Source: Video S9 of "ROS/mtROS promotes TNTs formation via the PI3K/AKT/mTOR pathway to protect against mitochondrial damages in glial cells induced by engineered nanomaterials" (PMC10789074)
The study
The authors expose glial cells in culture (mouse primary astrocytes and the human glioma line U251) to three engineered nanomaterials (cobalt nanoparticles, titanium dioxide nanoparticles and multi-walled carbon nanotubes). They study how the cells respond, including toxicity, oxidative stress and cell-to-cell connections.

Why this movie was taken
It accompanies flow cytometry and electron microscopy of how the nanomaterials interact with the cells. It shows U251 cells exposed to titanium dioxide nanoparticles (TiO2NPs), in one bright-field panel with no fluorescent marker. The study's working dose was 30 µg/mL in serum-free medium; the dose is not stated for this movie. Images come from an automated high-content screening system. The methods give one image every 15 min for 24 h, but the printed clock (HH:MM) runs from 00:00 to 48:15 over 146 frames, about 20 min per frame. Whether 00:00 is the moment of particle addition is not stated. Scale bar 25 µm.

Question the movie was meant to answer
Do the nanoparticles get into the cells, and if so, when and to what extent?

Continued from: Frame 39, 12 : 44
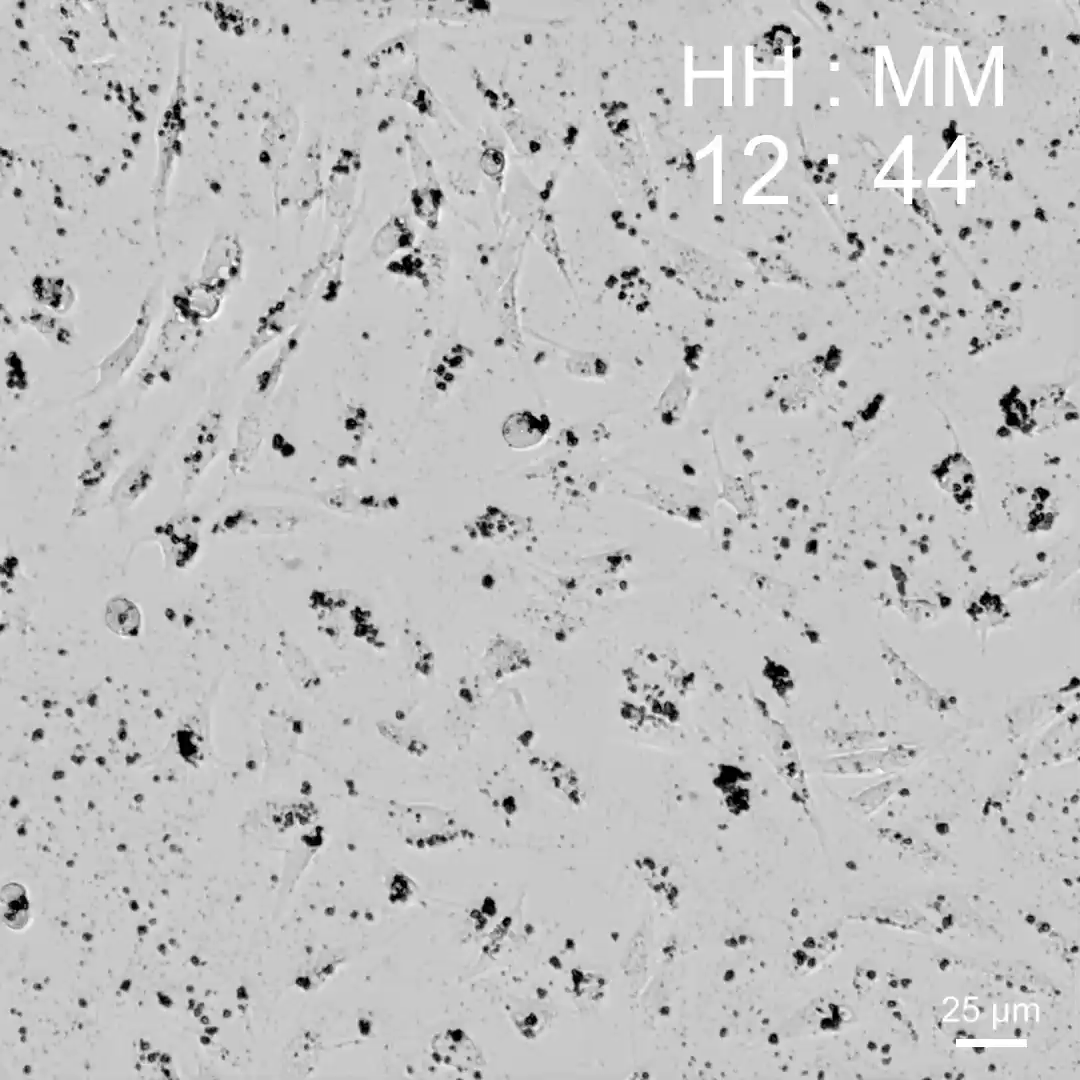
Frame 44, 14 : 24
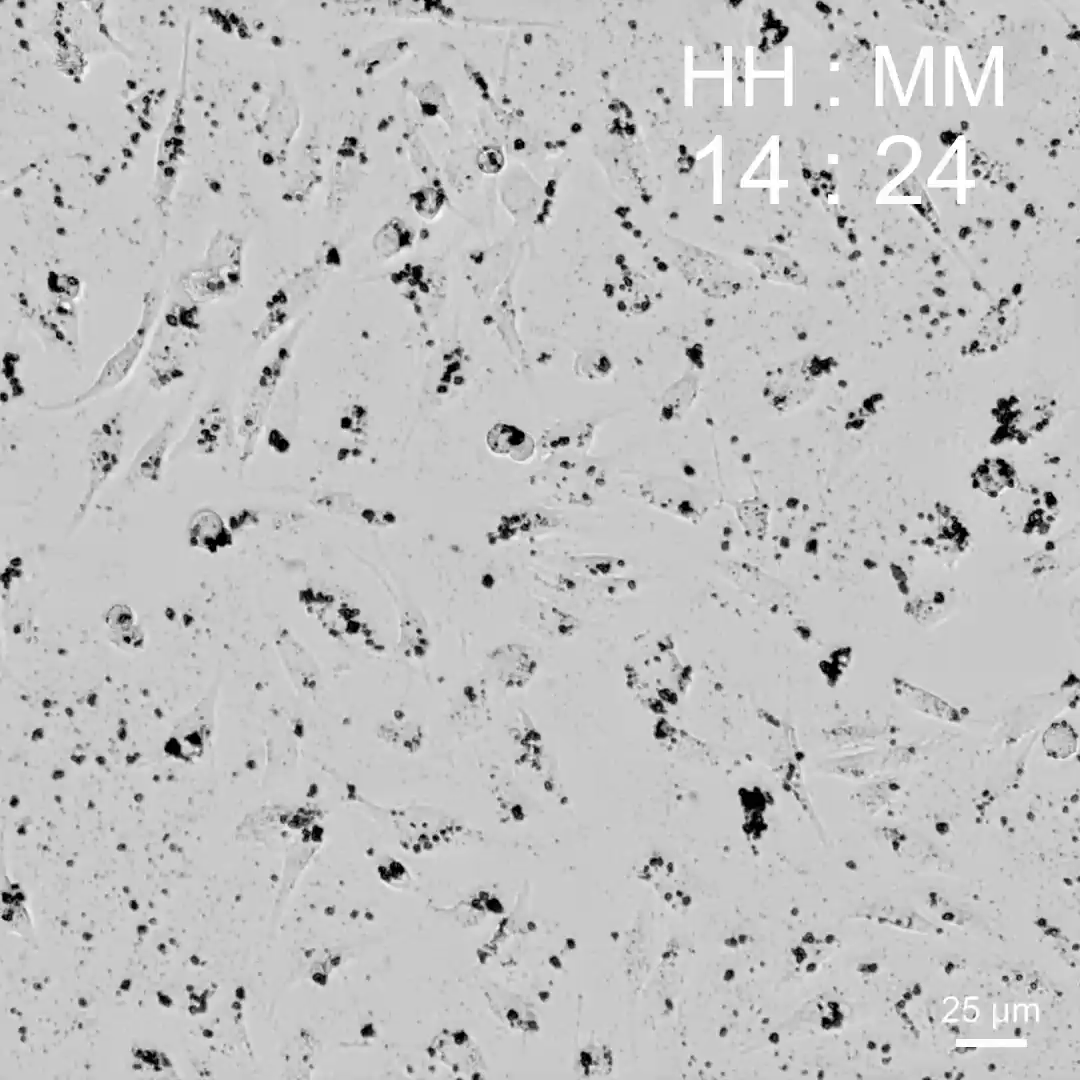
The U251 cells are hauling titanium dioxide in several directions and dividing shared loads. The clump right of centre turns as it travels, strings out at about 13:44–14:04, then compacts again about 20 µm from its start, as expected for cargo on a steering cell rather than drift. At the right, another loaded cell moves about 25 µm into a patch of free grains, its cluster loosening as it goes. The shared central cluster separates into two groups, the lower one beside an extending cell, so neighbours probably take part each.

Three round cells now constrict with coarse grains at the waist. The central one pinches at 13:24, with one lobe blebbed and grains packed between, and is still two-lobed at 14:24. The one at the lower left edge is two-lobed until about 13:24, then flattens with its load. The upper-left one parts from 13:44 into a heavily loaded body and a smaller one holding one large grain. These fit cytokinesis. In Dictyostelium, beads stuck to the surface ride cortical flow to the cleavage furrow, and large ones slow division (PMC6562445), so grains at the waist here are probably outside. Left of centre, a heavily loaded cell is round by 13:44.

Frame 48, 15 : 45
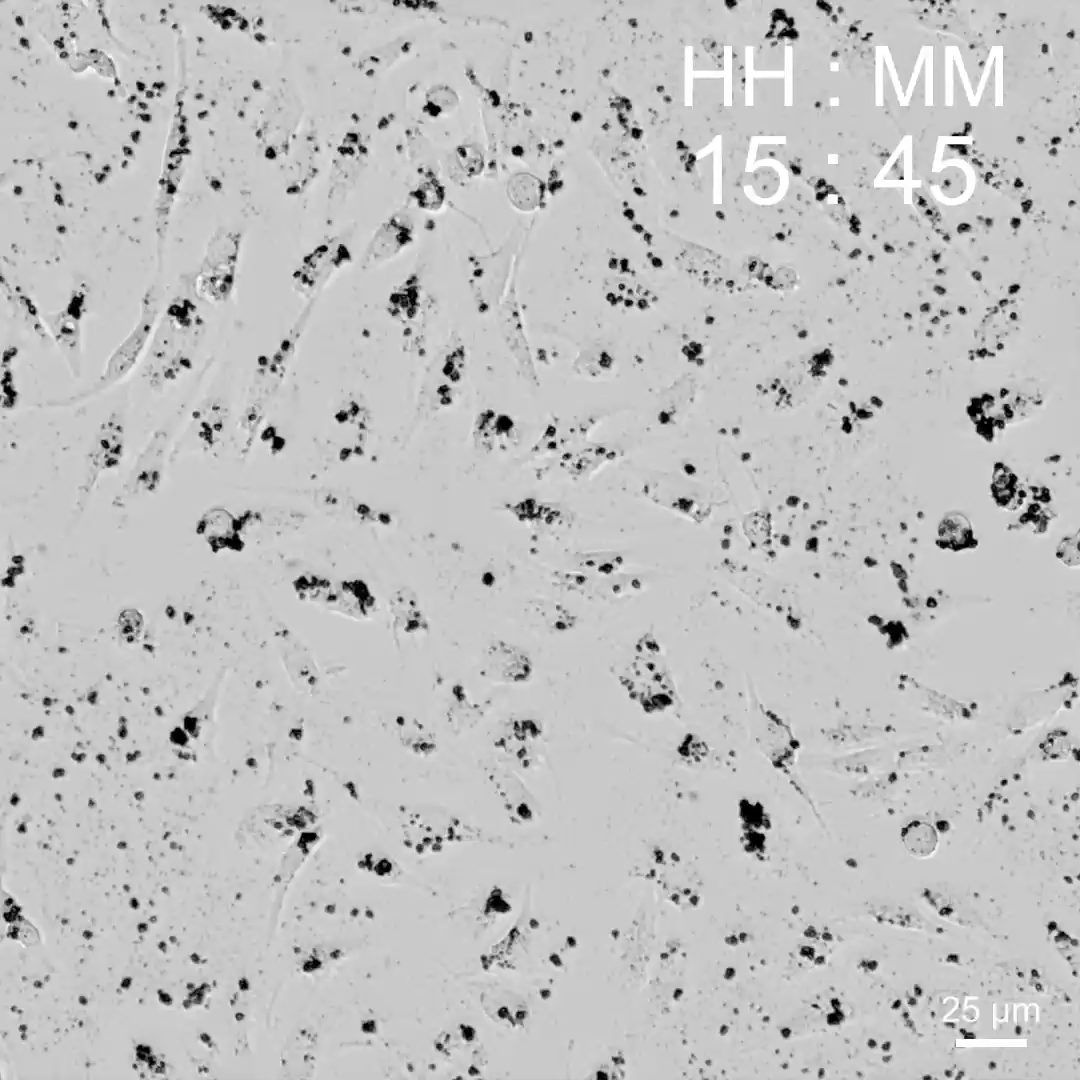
The U251 cells keep reshaping around titanium dioxide that travels with them. At the right, a spread, loaded cell rounds up by 15:05 and its scattered grains gather in a cap on one side. Many stick out past the rim, so contraction has pulled in a load that is probably still largely on the surface. Below it, the hauled clump advances about 25 µm, consistent with a crawling cell.

Two of the constricted cells now seem to yield daughters. The central one looks like a single outline as it flattens at 15:05–15:25, but by 15:45 its grains have parted into a finely speckled group and a dense clump, with a pale line starting between them. In the upper left, the heavily loaded body and its smaller partner flatten and move apart. Both cases share the load unequally. At the right edge, a round cell briefly shows a pale sphere beside it at 14:45, which could be a daughter or a bleb, and has flattened by 15:05.

By 15:45 two lightly loaded cells, one upper central and one lower right, are smooth spheres. Mitotic rounding is likely, but they could be detaching. Free grains remain plentiful at the lower left.

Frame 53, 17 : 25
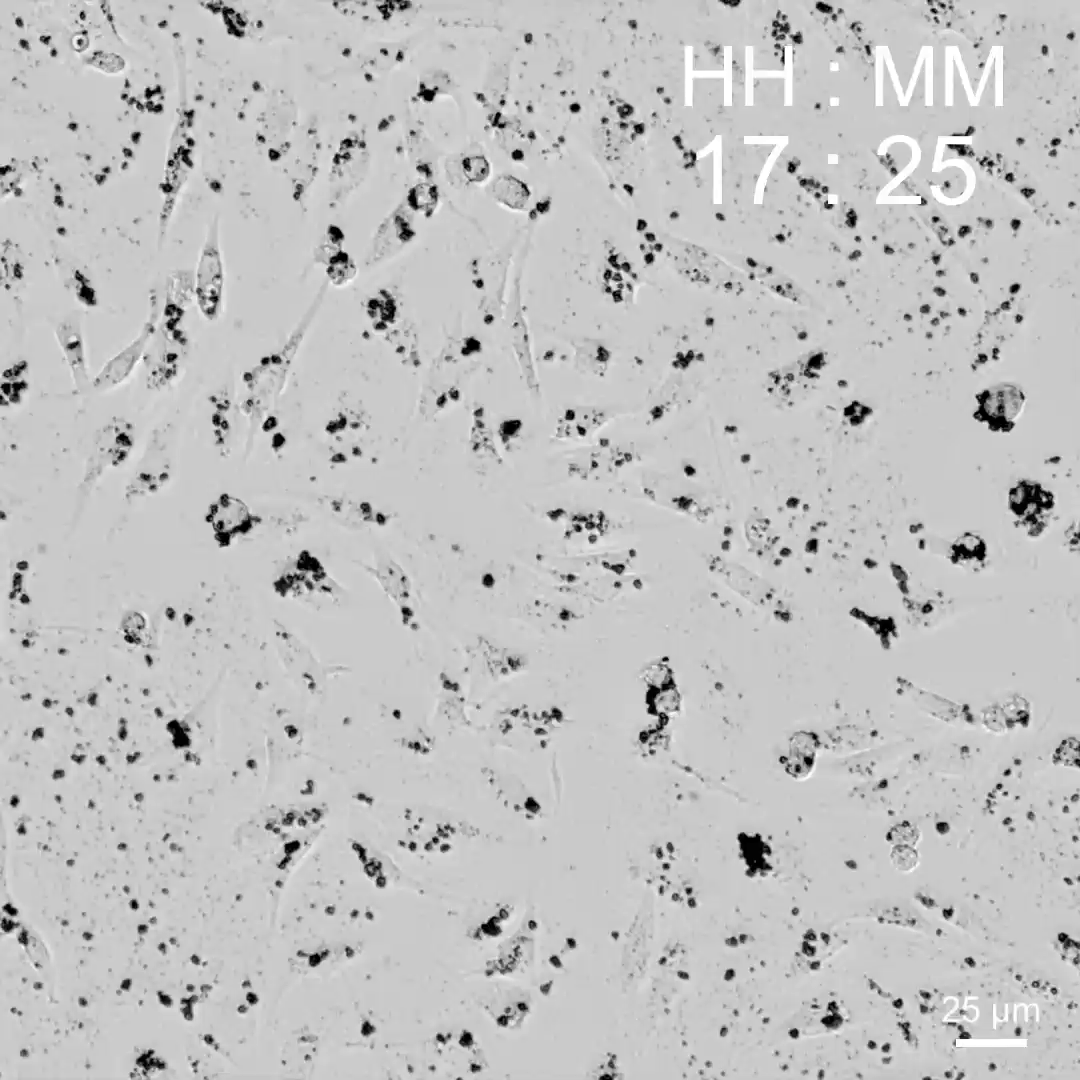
One loaded U251 cell has now divided, and several others are furrowing. The central pair is two flattened bodies parted by a clear border from 16:05, the dense clump in one and finer grains in the other, so carrying titanium dioxide does not always prevent cytokinesis.

The lower-right sphere constricts into two similar blebbed bodies by 16:45, confirming mitotic rounding. A spindle-shaped cell up and left of it rounds by 16:05 and forms two lobes by 16:45, its large grains mostly in the lower one. The pale cell at the right edge is round by 16:25 and a bubbling pair from 17:05. At the right, the capped cell stretches at 16:25 into two pale, blebbed lobes with its load across the middle, then is compact again by 17:05. The most heavily loaded one, right of centre, rounds by 16:25 and is two-lobed by 17:25, its load bunched along the constriction. Paired bodies and timing favour cytokinesis with transient blebbing over death. Grains that jut past the rim and collect at waists are probably on the surface, riding the cortex.

At the far right, another loaded cell rounds by 17:25 without visibly splitting.

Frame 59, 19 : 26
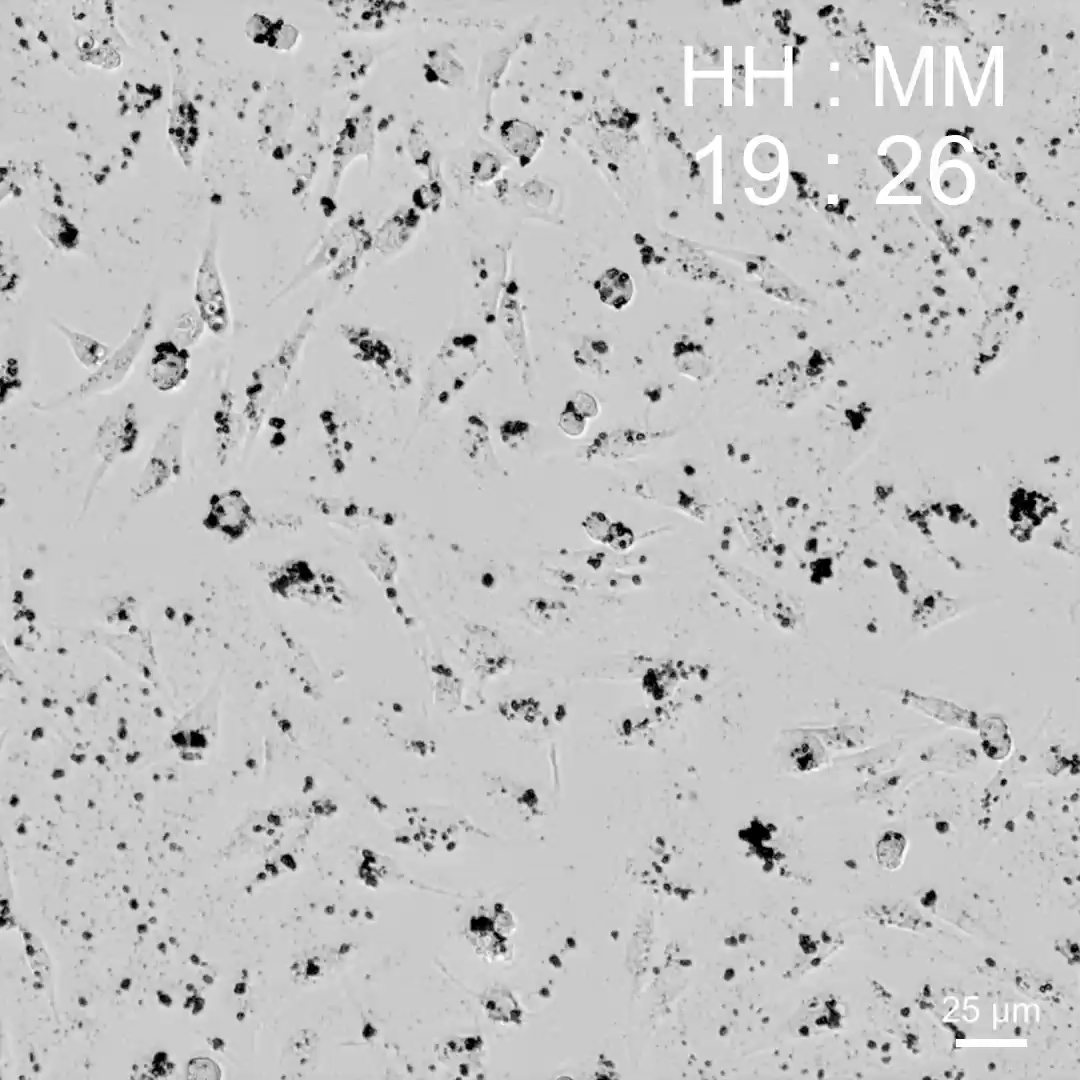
Several U251 cells that furrowed now return to single outlines. The lower-right pair merges into one body by 18:06, the spindle cell's by 18:26 and the right-edge pair at about 19:06–19:26. The capped cell at the right is spread as one body by 17:46, and the heavily loaded cell re-spreads from about 18:06. The central pair, by contrast, stays two. Furrows may have regressed, leaving binucleate cells; retracting blebs or overlapping daughters are alternatives. In human cells given asbestos fibres, about 20% of mitoses regress to one multinucleate cell, while some with a trapped fibre finish and pass it to one daughter (PMC4891019). Whether titanium dioxide acts likewise is a guess, since nuclei cannot be counted and lightly loaded cells also rejoined.

More cells round up. Just below centre, a loaded one is round by 18:26 and two-lobed by 19:06, with large grains mainly in one lobe. Above it, another is round from 18:26 with grains inside a smooth outline, and by 19:26 it is pinched in two with grains drawn to the waist.

At the far right, the heavily loaded sphere is gone by 17:46, so it has probably detached. The hauled clump right of centre travels nearly 30 µm, so adhesion and motility persist elsewhere.

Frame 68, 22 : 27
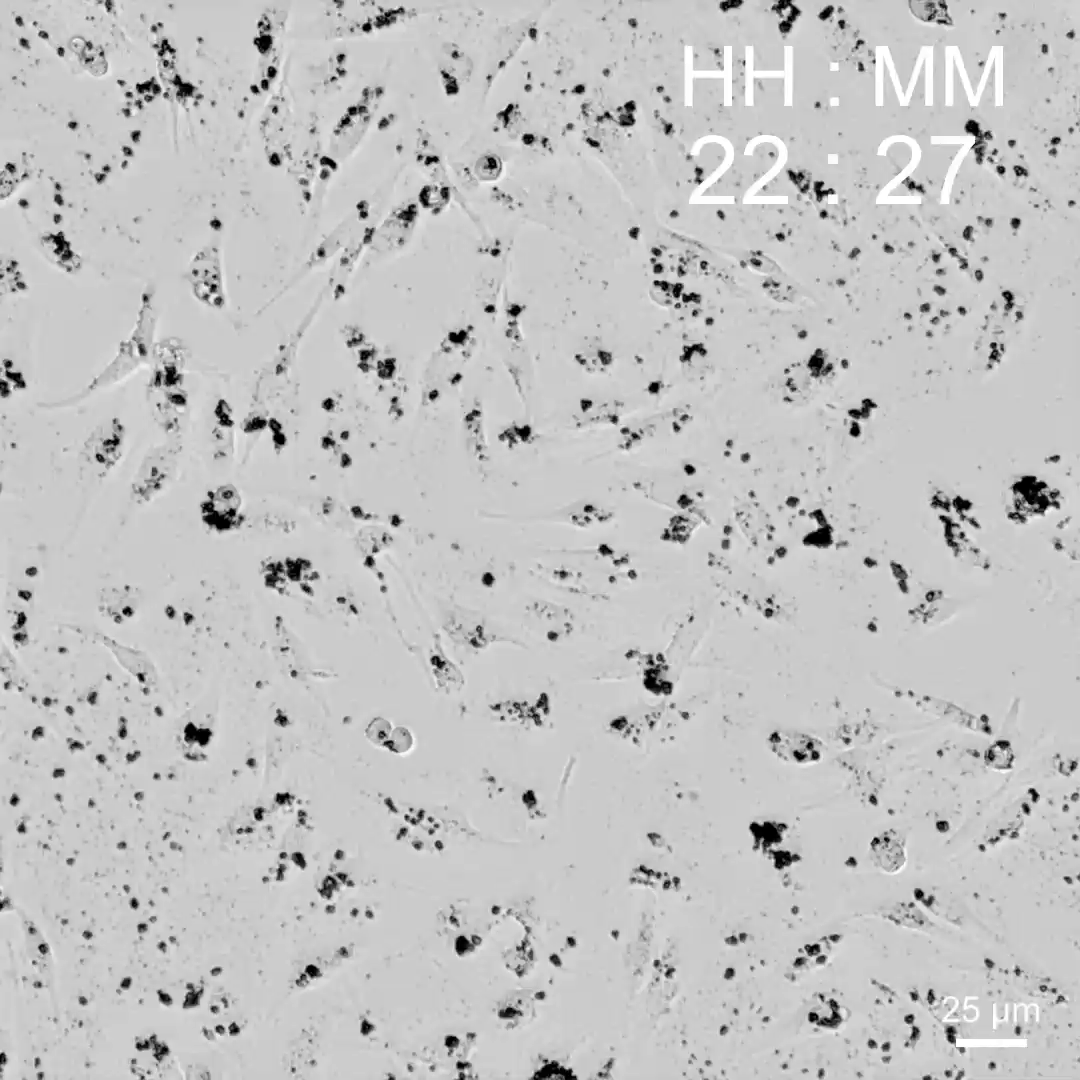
Some U251 cells complete division while carrying titanium dioxide, and the clearest case splits its load unequally. The two-lobed cell just below centre elongates by 20:06 and separates into two bodies by 20:26. By 22:27 they lie about 30 µm apart, the left one with a long process and the right one with most of the large grains. This separation is true cytokinesis, so rejoining is not universal.

Above it, the pinched cell stays elongated to 20:26 with grains near its waist, then flattens from 20:46 as one patch with grains across it and no clear second daughter.

At the right, an arc of grains draws into a compact column after 20:46, probably as its cell contracts. Left of centre, the heavily loaded cell, round for over 6 h, pushes out a pale, blebbed lobe from 20:06 while its clump stays on the other side, so much of the load is probably still on the surface. That lobe could be a late division attempt or injury. Nearby, a cell with a few coarse grains rounds by 21:07 and pinches into two smooth lobes by 21:47, still paired at 22:27 with grains beside the waist, so it is probably dividing.

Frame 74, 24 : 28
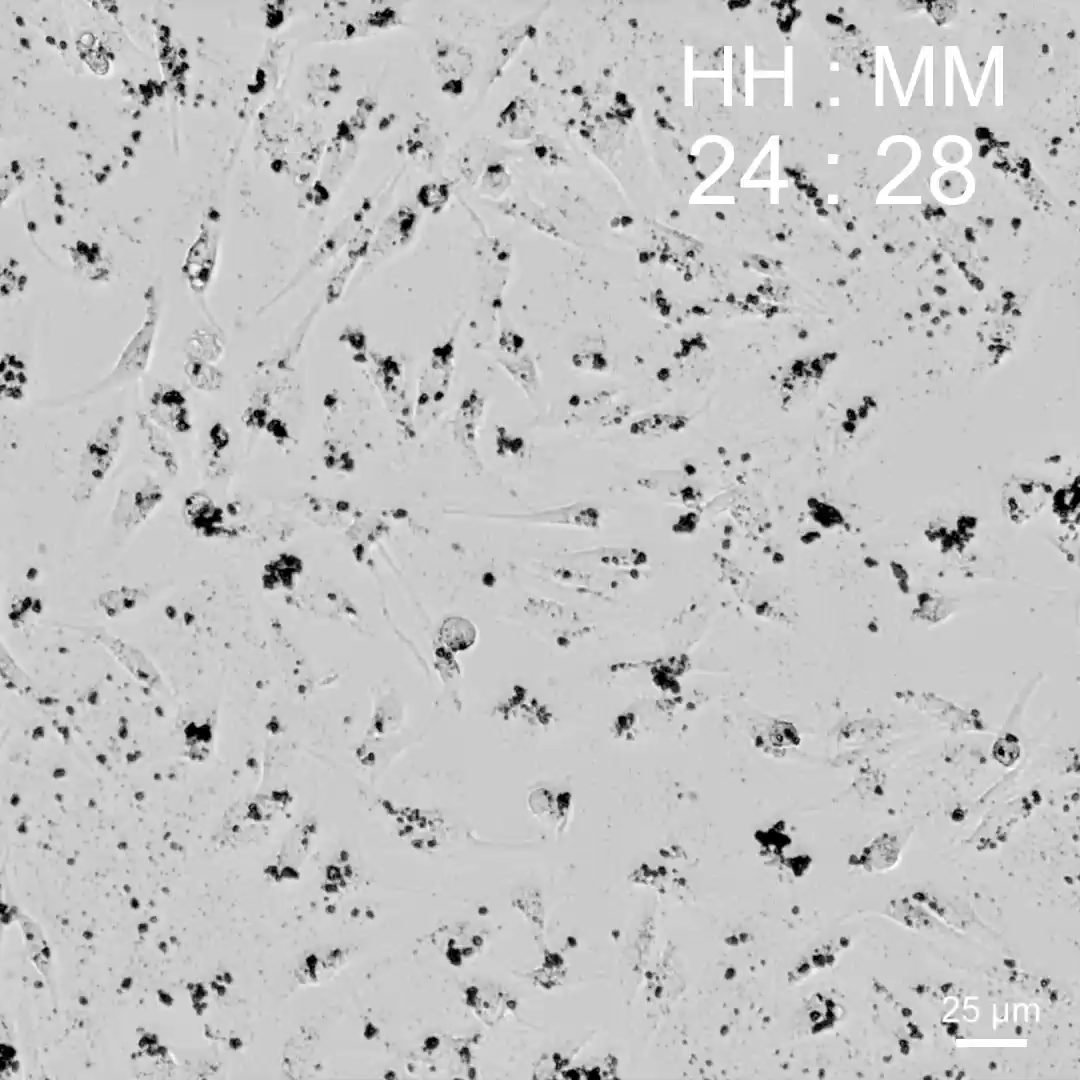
The U251 cells continue to redistribute titanium dioxide, and dividing cells end differently. The paired cell left of centre draws together at 23:07–23:27, but then opens: by 24:28 two flattened bodies lie apart, each with its own grains. So a pair that looks single for a time can still be two daughters. The lower-right sphere also spreads into a tapered cell.

Below the centre, another cell rounds by 23:07 with its clump at one side. At 23:47 it has pinched into two spheres, one pale and one holding the clump, yet by 24:28 it is closing into one compact outline. Furrow regression is likely, although one daughter lying over the other could look the same. Near the centre, a cell forms a pale sphere by 24:08 with its large grains beside it. These coarse loads are probably mainly surface-bound, whatever smaller material may be inside.

In the upper right, a compact group loosens from about 23:27, and grains extend toward a neighbour that held few, consistent with cells pulling apart a shared load. The densest right-hand mass moves outward, leaving a lightly loaded cell body behind. Division or separation of overlapping cells could explain that.

